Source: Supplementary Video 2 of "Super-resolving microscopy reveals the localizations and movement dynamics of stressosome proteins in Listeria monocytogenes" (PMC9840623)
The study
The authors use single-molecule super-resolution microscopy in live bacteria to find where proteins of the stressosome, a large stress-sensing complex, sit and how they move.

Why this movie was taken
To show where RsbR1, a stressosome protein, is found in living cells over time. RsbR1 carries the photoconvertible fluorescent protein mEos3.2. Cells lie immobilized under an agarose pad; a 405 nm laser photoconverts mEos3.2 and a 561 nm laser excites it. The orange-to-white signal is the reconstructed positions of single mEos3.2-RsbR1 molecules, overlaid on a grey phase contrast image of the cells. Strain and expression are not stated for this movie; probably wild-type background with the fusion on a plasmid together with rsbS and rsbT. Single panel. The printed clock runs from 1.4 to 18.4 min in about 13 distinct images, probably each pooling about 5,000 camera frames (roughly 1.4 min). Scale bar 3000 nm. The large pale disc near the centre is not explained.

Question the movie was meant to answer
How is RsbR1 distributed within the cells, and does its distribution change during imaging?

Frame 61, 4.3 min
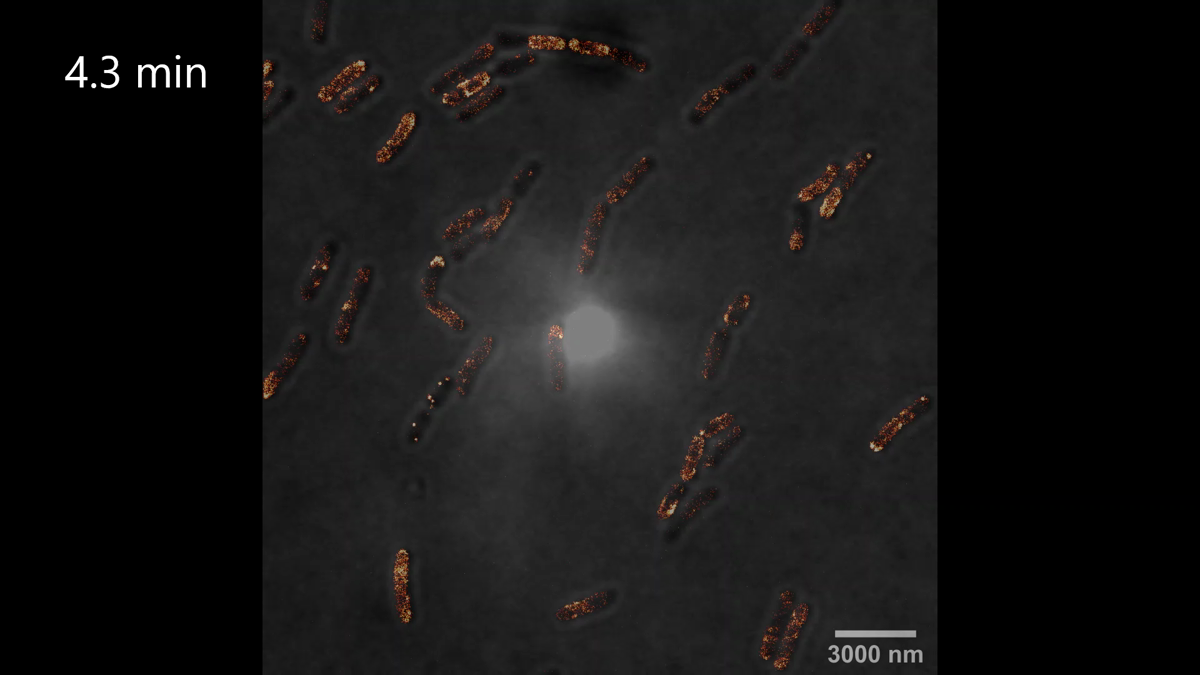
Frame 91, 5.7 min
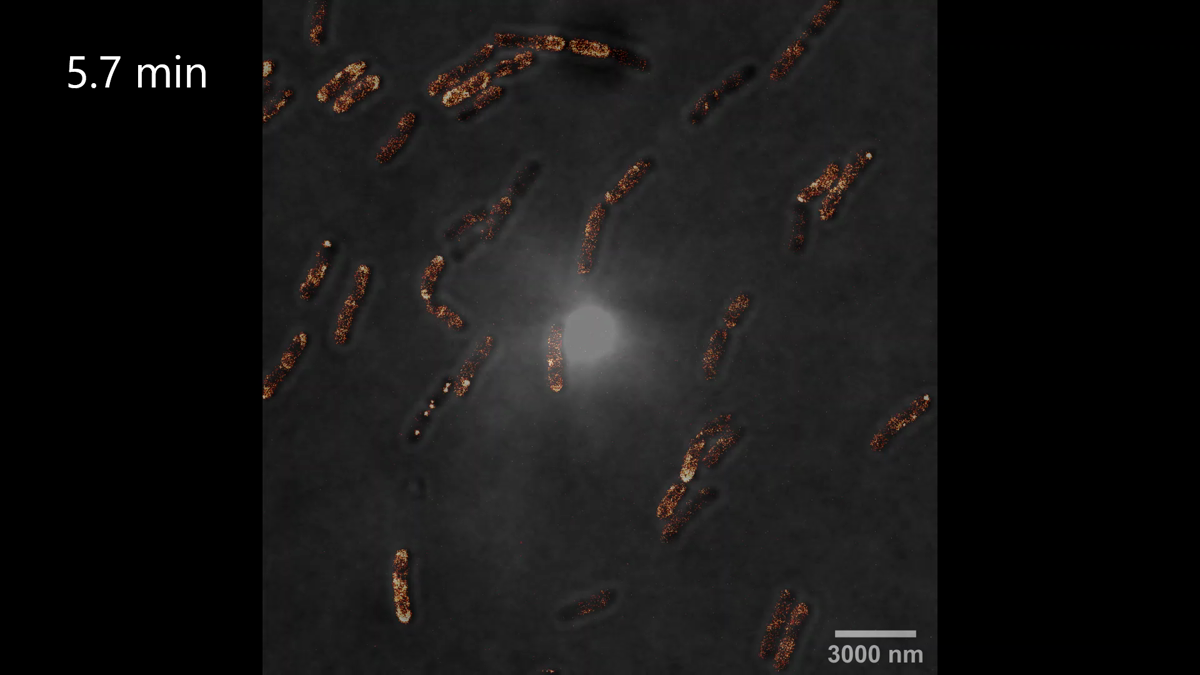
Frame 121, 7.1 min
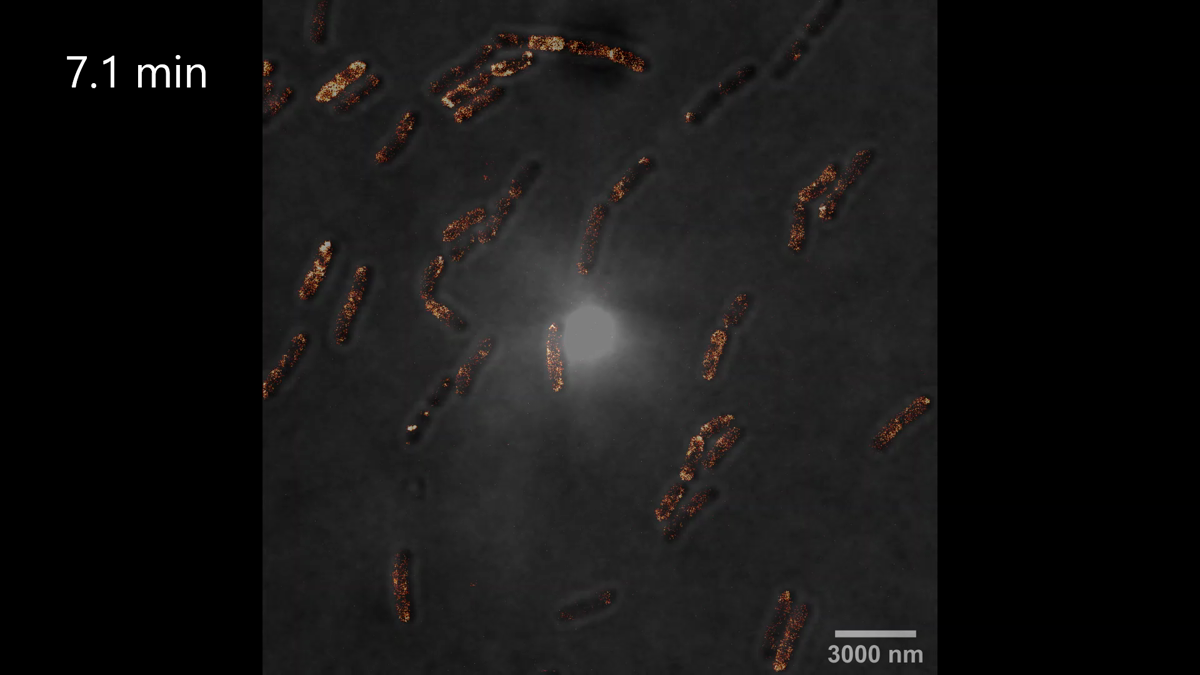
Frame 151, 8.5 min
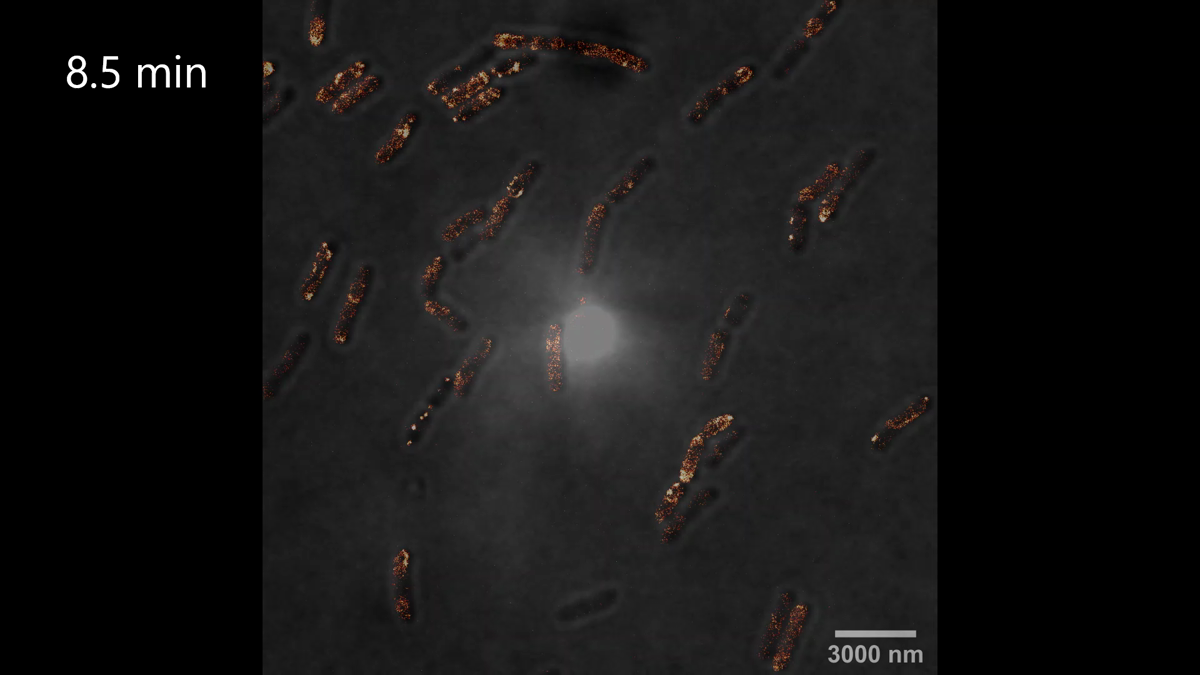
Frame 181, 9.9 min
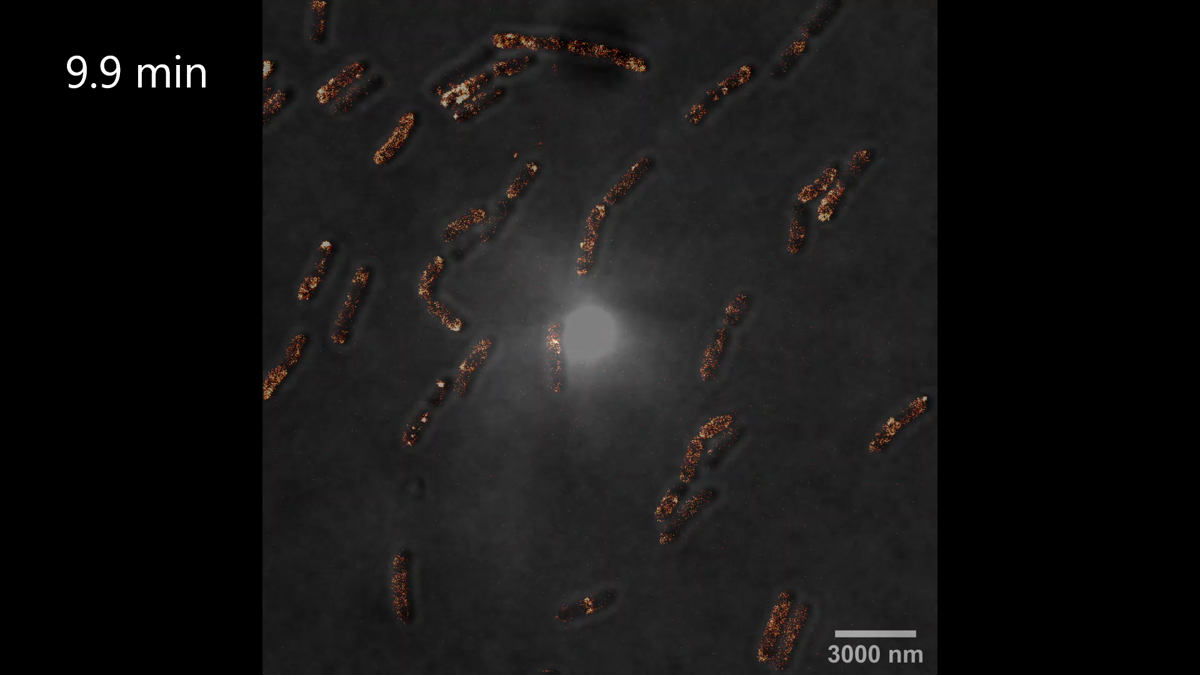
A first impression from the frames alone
RsbR1 outlines sparse interiors as transient closed loops, possibly returning in the same rod. Frames: single cells show signal around a sparse interior for about one image. What looks like the same upper-left rod has an outline at 4.3 and 5.7 min and two adjoining loops at 15.6 min. The upper cell of the short chain has a tight ring-like arc at 8.5 min that is gone at 9.9 min. The notes also report weaker signal along the midline than along the flanks in straight rods. A uniformly filled rod would give the opposite. Inference: large complexes excluded by one or two nucleoids, or bound transiently at the membrane, would produce this. Two loops would fit two segregated nucleoids or two daughters. If loops recur in one rod, a stable internal object such as the nucleoid is favoured over random sampling.

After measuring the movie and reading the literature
RsbR1 loops mostly reflect a lasting edge pattern
In live Listeria, the stress protein RsbR1 is denser near the cell edge than in the middle in most cells measured, as the paper already shows, and the short-lived "loops" in this movie are no more frequent than patchy sampling of that lasting pattern would give.

What cannot be tested comes first. No DNA or membrane stain and no prli42-deletion movie is available, so the cause of the sparse interiors is inferred, not seen.

The loops are in the pixels. The upper-left rod shows one at 4.3 min and two at 15.6 min, and the central cell of the lower-right chain shows one in half the cell at 17.0 min. The cited arc at 8.5 min is only a thin crescent.

After drift correction, averaging all 13 images shows an edge-enriched pattern. The upper-left rod's own average is one simple rim without two lobes. Midline signal is below 0.9 of the flanks in 14 of 18 cells here and 11 of 11 in the second RsbR1 movie, against 0 of 17 for RsbL, a relative of RsbR1, before it clusters. It holds in both halves of the movie in 12 of 18 and 11 of 11 cells. The bias is therefore lasting in most cells, not transient. It is not unique to RsbR1: late, clustered RsbL shows it in 15 of 17.

Do loops add anything to that pattern? I compared a closed-loop score with surrogates that keep each cell's average map and patchiness. In this movie strong loops are no more common than chance, 4.3% against 6.1% of 234 cell-images. Of five named images, one beats its surrogates (4.3 min, p=0.027, uncorrected). Hole positions recur no more than in filled RsbL. Power is modest: 32% of main-movie images scored as loops after a ring was planted. Movie 1 goes the other way, with 35 loops against about 21 expected, mostly from four cells.

Membrane or nucleoid? One projected profile fits either. For the membrane, the Movie 1 rim follows the pole, with the hollow just inside it, and the source paper's M-shaped profile flattens without the membrane anchor Prli42 (three cells each). Against it, main-movie poles are bright caps, the paper's Fig. 3d cell shows no clear rim, Supp. Fig. 10 is noisy, a reviewer doubted the Prli42 evidence, and fractionation finds RsbR1 mostly cytosolic. RsbL clusters form without Prli42, so a hollow alone does not prove that anchor. I put the lasting peripheral pool at 70%.

The paper already states and plots peripheral RsbR1 and cites this movie for membrane-proximal clusters. "Around a sparse interior" is right and known; "transient", "returning" and "nucleoid" are not supported here.

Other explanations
1) Nucleoid exclusion as main or sole cause: about 17%. For: full exclusion from a core of 4/7 of the radius gives 0.73, so one projected profile cannot separate it from membrane; the brightest Movie 1 cell has filled poles and lasting dark lobes; main poles are bright caps; late RsbL clusters are also peripheral. Against: the dip flattens without Prli42 although a slow cluster fraction persists there; midline signal varies little along the cell (0.95 vs 1.10 at mid-cell in Movie 1, and RsbL has a similar bump). No DNA stain.

2) Transient assembly of rings beyond the standing rim: about 5%. For: Movie 1 excess (35 vs about 21) and one main image at p=0.027. Against: no excess in the main movie; 4 of 5 named images are ordinary.

3) Reconstruction artefact such as crowded emitters lost at the centre: about 5%. Against: brighter images are not hollower (rho +0.2 main, +0.08 Movie 1) and dense early RsbL is filled. Different fields and densities remain a limit of this control.

4) Sparse sampling of a uniformly filled rod: about 3% as a full account, because the 13-image mean is hollow in 14/18 cells.

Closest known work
PMC9840623 (source, opened) is nearest: same protein, same edge pattern, with Prli42, Δprli42 and RsbL comparisons. What is left: per-cell counts over time and the test showing that single-window loops in this movie are not in excess, a check rather than a new finding.

PMC8115616 (opened): mycobacterial stressosome foci, about a third polar; it says B. subtilis RsbR foci lie scattered around the nucleoid (citing Marles-Wright 2008, not opened). Different organisms; foci, not loops.

PMC7705745 (opened at passages): L. monocytogenes RsbR1 mostly cytosolic by fractionation, seen in membrane only after concentration; conflicts with a dominant membrane pool.

PMC5966378 (abstract only): nucleoid exclusion of DnaK-substrate complexes in E. coli; same principle, different protein.

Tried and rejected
A first loop null that rolled flanks and centre independently was rejected: it breaks correlated patches and manufactures holes. Movie 1 and RsbL arrays were transposed in checks, so those lines are invalid; redone in checks. Automatic segmentation of the main movie included the scale bar and merged cells; 20 cells were hand-traced, and two bad fits in the packed cluster dropped, which lowers the count from 19/20 to 14/18 on the smoothed measure. Axial correlation maps were inspected for a mid-cell barrier behind half-cell loops; blocks differ between cells and 13 images are too few. Late RsbL is hollow too (0.74, 15/17), so only early RsbL serves as the filled control. My first draft called the rim near-universal and the Movie 1 excess a one-cell effect; a check corrects both.

